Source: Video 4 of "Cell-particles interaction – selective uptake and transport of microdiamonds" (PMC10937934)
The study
The authors add 1 µm carboxylated diamond particles, or latex beads of similar size, to cultured mouse embryonic fibroblasts (MEF 3T3) and film how cells and particles interact. They also test the parts played by the cytoskeleton and by motor proteins of the myosin family.

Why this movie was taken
It is an enlarged crop of a live-cell recording of an untreated cell with microdiamonds deposited around it. The cell is transfected with EGFP-F-tractin, which labels filamentous actin (green). The microdiamonds fluoresce red from their nitrogen-vacancy centres; red and green overlap appears yellow. Single panel, widefield fluorescence, 40x oil objective, particles at 5 µg/mL. The methods give one image every 5 min over 3 h for the parent recording; the file has 27 frames, with no printed clock or scale bar. The first frame shows no visible red; the paper does not say why. Display contrast was adjusted, so bright areas may be saturated.

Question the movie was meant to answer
How do microdiamonds at the cell behave over time, and how do their positions relate to the labelled actin?

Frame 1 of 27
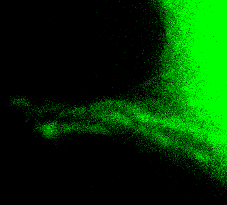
This fibroblast explores its surroundings by polymerising actin beneath its membrane, and it keeps long extensions stiff with bundled filaments. In fibroblasts generally, actin assembly drives protrusion at the tips, while rearward actin flow and myosin motors pull back material linked to the cortex. A 1 µm carboxylated diamond, probably coated with serum proteins, could adhere to this membrane, couple to the flow and be carried toward the cell body or engulfed. The alternatives are drifting freely, or staying put while the cell moves over it. The experiment asks which happens, using F-tractin to report filamentous actin and the nitrogen-vacancy signal to report the particles.

At the start, the cell already has a tapering process reaching out from its body. F-tractin resolves at least two strands along it, probably actin bundles, which diverge into two distal branches: one thin and faint, the other ending in a brighter knob. That knob could be a local actin accumulation, a thicker or folded tip, or actin around an unseen particle; one frame cannot separate these. The cell body is saturated, so its internal actin cannot be read. No nitrogen-vacancy signal is visible here, and in the wider recording of the same cell (Supplementary Video 3) none appears anywhere around the cell at this time or in the 15 min before. The diamonds are therefore probably still suspended above the focal plane and settling, so contacts have yet to form or be seen.

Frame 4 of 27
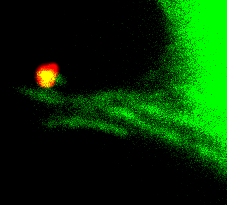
A diamond, or a small cluster of them, has now come up against the fibroblast's process, probably touching it, although how it got there is unresolved. Nitrogen-vacancy signal first appeared beside the tip of the upper branch, was missing at the next time point, and now sits next to that branch, closer to the cell body. In the wider recording the first particle shows about twice the area and signal of the one here, and nothing remains near the process in between. They are therefore probably two different particles settling from the medium, and this sequence is not evidence of actin-driven transport.

F-tractin signal overlaps the side of the particle nearest the branch, and a faint patch lies on its cell-body side. A thin actin-containing fold or protrusion may be gripping the diamond, but bleed-through from such a bright particle could also produce the overlap.

The lower branch's knob dispersed within one interval and no diamond signal appeared there, favouring a transient actin accumulation or tip fold. The proximal bundles persist, so the process keeps its core while its tips remodel.

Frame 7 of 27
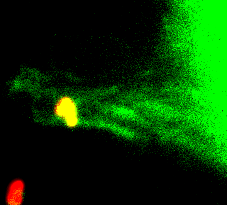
The fibroblast has probably captured the diamond on its process and begun drawing it inward. Assuming it is the same cluster, it first crossed the upper branch into the space between the branches, then moved slowly toward the cell body, with its largest inward step last, about 1.6 µm in 5 min. The proximal actin bundles barely shifted, so the whole process retracting is unlikely. Meanwhile the upper tip forked and spread into a fan of faint F-tractin. A particle moving inward while the tip spreads outward fits coupling to rearward actin flow, perhaps with myosin pulling, though neither is measured here.

A small diamond appeared beside the lower branch, then vanished as the cluster gained a lobe on that side. It could have been picked up, but the cluster's signal rose by several times what that dim diamond showed, so rotation or refocusing of the cluster is at least as likely. F-tractin brightened briefly beside the lobe, possibly transient actin assembly.

Off-cell diamonds also show overlap, so overlap alone cannot establish an actin grip or engulfment. One of those diamonds disappears between frames, while a settled pair stays where it is and only swivels; the captured cluster instead advances along the process.

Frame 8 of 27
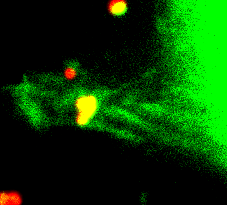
The fibroblast keeps drawing the captured cluster inward while its process holds its front and fills in behind it, so the particle moves back from a leading edge that is not retracting. The cluster takes its longest inward step so far, about 1.9 µm, while the proximal bundles rearrange slightly without retracting to match. F-tractin now forms a band across the tip, joining the two branches, with fainter signal behind it; probably a small lamella has filled the gap through actin assembly at its front. This strengthens the case for coupling to rearward flow, although myosin pulling remains untested.

The cluster also pivots: its main mass advances about twice as far as its lobe, which now trails. Uneven pulling, or adhesion holding the lobe back, could explain this. However, the settled off-cell pair swivels even further in the same interval with no cell on it, so a loosely tethered cluster could simply have turned.

A small diamond appears at the process's upper edge beside a faint F-tractin patch, possibly a ruffle making contact. An off-cell diamond has an F-tractin-channel rim on the same side as the cluster's, so that rim is not evidence of an actin grip.

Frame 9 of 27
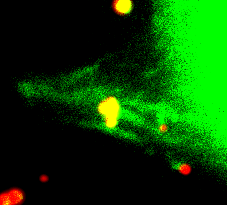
The fibroblast keeps hauling the captured cluster toward its body, now with its longest step yet, about 2.5 µm in 5 min or 0.5 µm/min. Settled diamonds around the whole cell show almost no common shift, so this is not field drift, and the lower proximal bundle stays nearly in place. The cluster therefore moves along the process, as expected for coupling to a flowing cortex or myosin-driven pulling. In other spreading cells, actin flows at 0.05–2.5 µm/min in the lamella behind the leading edge (PMC2535565), so this speed fits a slow lamellar flow. The lobe now advances further than the main mass and catches up, so any adhesion holding it back was temporary, or the cluster was only rocking.

The tip has stopped spreading: its F-tractin band is gone, the lower corner has withdrawn, and the front pulls back by about 1 µm and tapers to a point. Local retraction could therefore add to the pull. An F-tractin ridge now marks the upper edge where a small diamond sat; that diamond's fate is unclear.

Two small diamonds appear nearer the cell body, each beside an F-tractin patch. Neither patch lies on the side of the usual offset rim, so small actin protrusions are possible, as is particle movement between exposures.

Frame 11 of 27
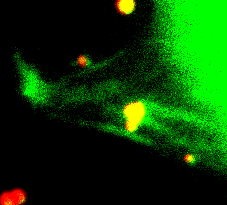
The fibroblast keeps carrying the captured cluster toward its body while rebuilding actin at the process tip. The cluster travels far more than the slight field drift seen in off-cell diamonds, and the lower bundle again moves little. As before, the main mass advances while the lobe almost stalls, then the lobe swings forward. This stop-and-go pivot could mean the lobe repeatedly sticks and releases, perhaps near the lower bundle, while rearward-flowing actin or myosin pulls the rest. Rocking of a loosely tethered cluster is the alternative, since the off-cell pair has also swivelled to and fro.

At the tip, F-tractin gathers into a compact patch, then broadens into a brighter wedge with a tapering spike, probably a renewed ruffle or small lamella. The tip holds its ground as the gap to the cluster widens, so the tip retraction I raised earlier contributes little.

Small diamonds reappear at different sites and cannot be tracked confidently. One off-cell diamond also had a detached F-tractin-channel patch, so the earlier patches more likely reflect particles moving between exposures than actin protrusions.

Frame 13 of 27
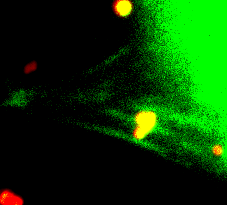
The fibroblast goes on carrying the diamond cluster inward, now more slowly but at a fairly even pace. The cluster seems to stall in the first interval, but off-cell diamonds then shift toward the tip side, hiding part of its advance; relative to them it moves about 0.6 µm, then 0.8 µm. The main mass again outruns the lobe, which still sits against the lower bundle, compatible with sticking there. An F-tractin strand now shows behind the cluster, on its tip side, so the cluster may be riding along a bundle. Rearward flow or myosin pulling would both fit.

The bright wedge at the tip collapsed within one interval, leaving a faint, thin extension that reaches beyond the field and later carries a small patch. The tip thus extends while the cluster recedes, again arguing against whole-process retraction.

The F-tractin ridge on the upper edge persists without its small diamond and straightens, so it is probably a marginal bundle, not actin gathered around the particle. Nearby, the F-tractin haze has broadened toward the off-cell diamond; the cell may be spreading, though defocus could contribute.

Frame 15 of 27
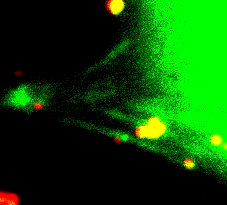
The fibroblast still draws the cluster toward its body, but now mostly by swinging it round. The main mass keeps advancing while the off-cell diamonds shift slightly the other way. The lobe barely moves along the process at first, then swings away from the lower bundle in the second interval and ends up trailing the mass, nearly in line with the process. This fits release of the sticking I suspected there, with flow or myosin pulling the cluster straight behind its leading side, though simple rolling is possible.

The denser actin region of the body has also edged outward near the cluster, beyond the field drift; the cell base may be spreading or thickening, so the gap may be closing from both sides.

At the tip, the F-tractin patch fades, then returns broader and brighter with a small diamond beside it. Because it was there before without that diamond, it is probably recurrent actin assembly or ruffling, not a response to contact. Compact F-tractin spots paired with briefly visible diamonds elsewhere probably reflect particles moving between exposures.

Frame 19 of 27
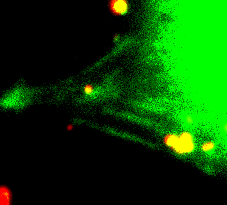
The fibroblast has now brought the captured cluster to the base of its process, beside the lower margin, covering about 3 µm while off-cell drift is small. Progress stays uneven: relative to settled diamonds, the second step is less than half as long as the other three. The cluster also turns until its lobe trails along the process, as expected if it is pulled from the body side.

Parallel F-tractin strands sharpen behind it, and one reaches its lobe midway through. They persist as it moves on, so bundles may guide it, with flow or myosin as the untested motor. A small diamond ahead, possibly the same one throughout, moves inward over two intervals. Another lingers just outside the upper margin without moving inward, so proximity alone does not ensure transport.

The tip's actin fades, then rebuilds as a wedge, supporting recurrent ruffling. The dense body region advances briefly but then withdraws, so I no longer think body spreading closes the gap; transport does. Engulfment remains unresolved.

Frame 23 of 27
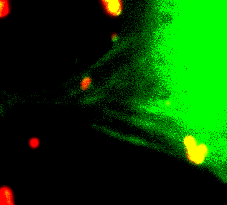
The fibroblast has slowed its delivery of the cluster, which now lies against the dense cell body at the lower margin. The cluster advances roughly 1.6 µm, about half its previous gain, while off-cell diamonds mostly jitter. It also turns as it goes, slowly and in one sense: the trailing lobe gains on the main mass and ends up turned toward the cell interior. The off-cell pair still swivels erratically, so the cell probably holds the cluster more firmly and is steering it.

The lowest F-tractin strand now changes too. Its outer end withdraws step by step toward the body, about as far as the cluster travels, and a brighter stretch on it probably shifts inward. The bundle may be shortening or sliding rearward, so local margin retraction, which I had discounted, could now accompany transport. Flow and myosin pulling remain unseparated.

This retraction is local. The wider recording shows the process tip advancing by nearly 3 µm over the same interval and spreading a spiky F-tractin fan, so the wedge leaves this field mainly by moving outward.

Small diamonds over the process jump between sites without a consistent inward course, so they are probably loosely held or drifting. The one ahead of the cluster vanishes, its fate unclear. The body's bright F-tractin signal still hides whether the cluster is engulfed.

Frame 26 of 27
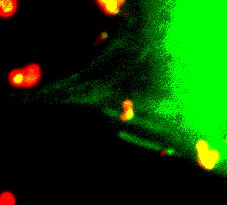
The fibroblast keeps drawing the cluster inward while a strand of its lower margin retracts. The cluster moves inward by about 1.3 µm in fairly even steps, hardly turning, while off-cell diamonds drift little. The dense body edge first pushes outward near the cluster, then ends only about half as far back as the cluster has moved, so a receding body edge does not account for the steady advance.

The lowest F-tractin strand strengthens the case for local retraction. Its outer end withdraws about 2.5 µm, twice as far as the cluster, and the strand becomes shorter, slightly thicker and about a third brighter, while its inner end and the strands above largely hold position. Release of an outer adhesion followed by myosin-driven contraction would fit, but neither is measured.

A small diamond or pair over the process probably jumps inward, pauses, then advances again as a larger group. Off-cell diamonds also join, so this grouping need not require the cell. The tip's F-tractin wedge returns, then fades again. Engulfment remains unresolved.

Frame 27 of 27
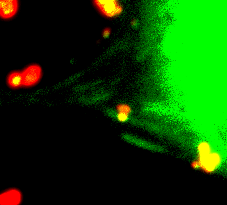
The fibroblast nearly pauses delivery of the captured cluster, which shifts by only about 0.3 µm, little more than the off-cell jitter. The lowest F-tractin strand slides slightly inward without further clear shortening, so margin retraction has also slowed. The dense body edge moves a little outward away from the cluster but not beside it, so that boundary probably tracks thickness or brightness as much as true spreading or withdrawal.

The small diamond beside the lowest strand disappears, and one now touches the cluster's outer side. If they are the same particle, it outpaced the cluster at least tenfold, suggesting loose movement along the margin, or a different particle arrived. The diamond group over the process compacts and slips slightly toward the tip, so being over actin does not guarantee inward transport.

Across the movie, sustained, uneven inward transport along actin strands favours coupling to cortical flow or contraction. Myosin's role and engulfment remain unresolved.

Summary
A spreading fibroblast assembles actin at its edges, while in fibroblasts generally rearward cortical flow and myosin contraction draw attached material toward the cell body. Times count from the first frame at 5 min per frame; sizes use the scale of the wider recording of this cell (Supplementary Video 3). At 0 min the cell had a branched process cored by actin bundles, with no diamonds in view; they were probably still settling. By 15 min a diamond cluster lay beside the process, and by 30 min it was moving inward. From 35 to 60 min the cluster travelled about 6 µm, at up to 0.5 µm/min, while the tip filled in, withdrew and ruffled. It covered about 4 µm more by 90 min, reaching the base of the process with sharp F-tractin strands behind it, then about 3 µm by 130 min. Transport thus slowed near the body and almost paused in the last interval. The cluster rocked early, then turned slowly in one sense. From about 100 min the outer end of the lowest strand withdrew, so local retraction or contraction may have contributed late. The process tip meanwhile ended about 2.5 µm further out than at 35 min, so the process as a whole did not retract.

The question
The movie answers this partly. One cluster, stable in apparent size from frame 6 to 26 and so probably the same one, moved persistently along the process to the cell body (frames 8, 13, 19 and 27), while settled off-cell diamonds only jittered and swivelled. F-tractin strands ran beside or behind it (frames 13 and 19), consistent with guidance by, or coupling to, actin. Its pace lies within the 0.05–2.5 µm/min reported for lamellar actin flow in other spreading cells (PMC2535565), though flow was not measured here. Smaller diamonds appeared, vanished or jumped, and some lay over actin without consistent inward movement. F-tractin overlap is weak evidence of contact, because off-cell diamonds also show it (frames 8 and 13). The widefield view cannot tell whether the cluster sat on, under or inside the cell, and saturation hides its fate at the body. Rearward flow and myosin pulling remain unseparated. In other 3T3 fibroblasts, beads on the lamellipodium were slowed strongly by blocking actin turnover and only slightly by blebbistatin (PMC5299216), and the blebbistatin-treated cell in Supplementary Video 5 still gathers diamonds, so myosin II may not be essential.

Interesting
1. The lowest F-tractin strand shortened from about 9 to 5 µm late on, its outer end moving while its inner end stayed nearly fixed, and it became slightly thicker and brighter (frames 19 and 27). This could be a bundle contracting after its outer adhesion released. I am fairly sure of the shortening, but unsure of the cause. Filming paxillin and myosin light chain alongside actin, with and without blebbistatin, would test it.

2. The cluster first rocked to and fro (frames 7–10), then turned slowly through more than 90° in one sense (frames 11–25). An off-cell pair swivelled erratically throughout, so the early rocking may be a loose tether and not contacts sticking and releasing. The later steady turn suggests a firmer hold, perhaps as more membrane wrapped around it. My confidence is moderate in the change and low in the cause. Faster 3D imaging with a membrane marker and actin speckles would separate these.

3. The cluster was carried steadily, but small diamonds over the process were not. More contacts might couple a cluster better to the cortex; height above the cell or uncertain identities could also explain it. My confidence is low. Tracking sized particles with defined coatings in 3D, plus a membrane marker, would test this.

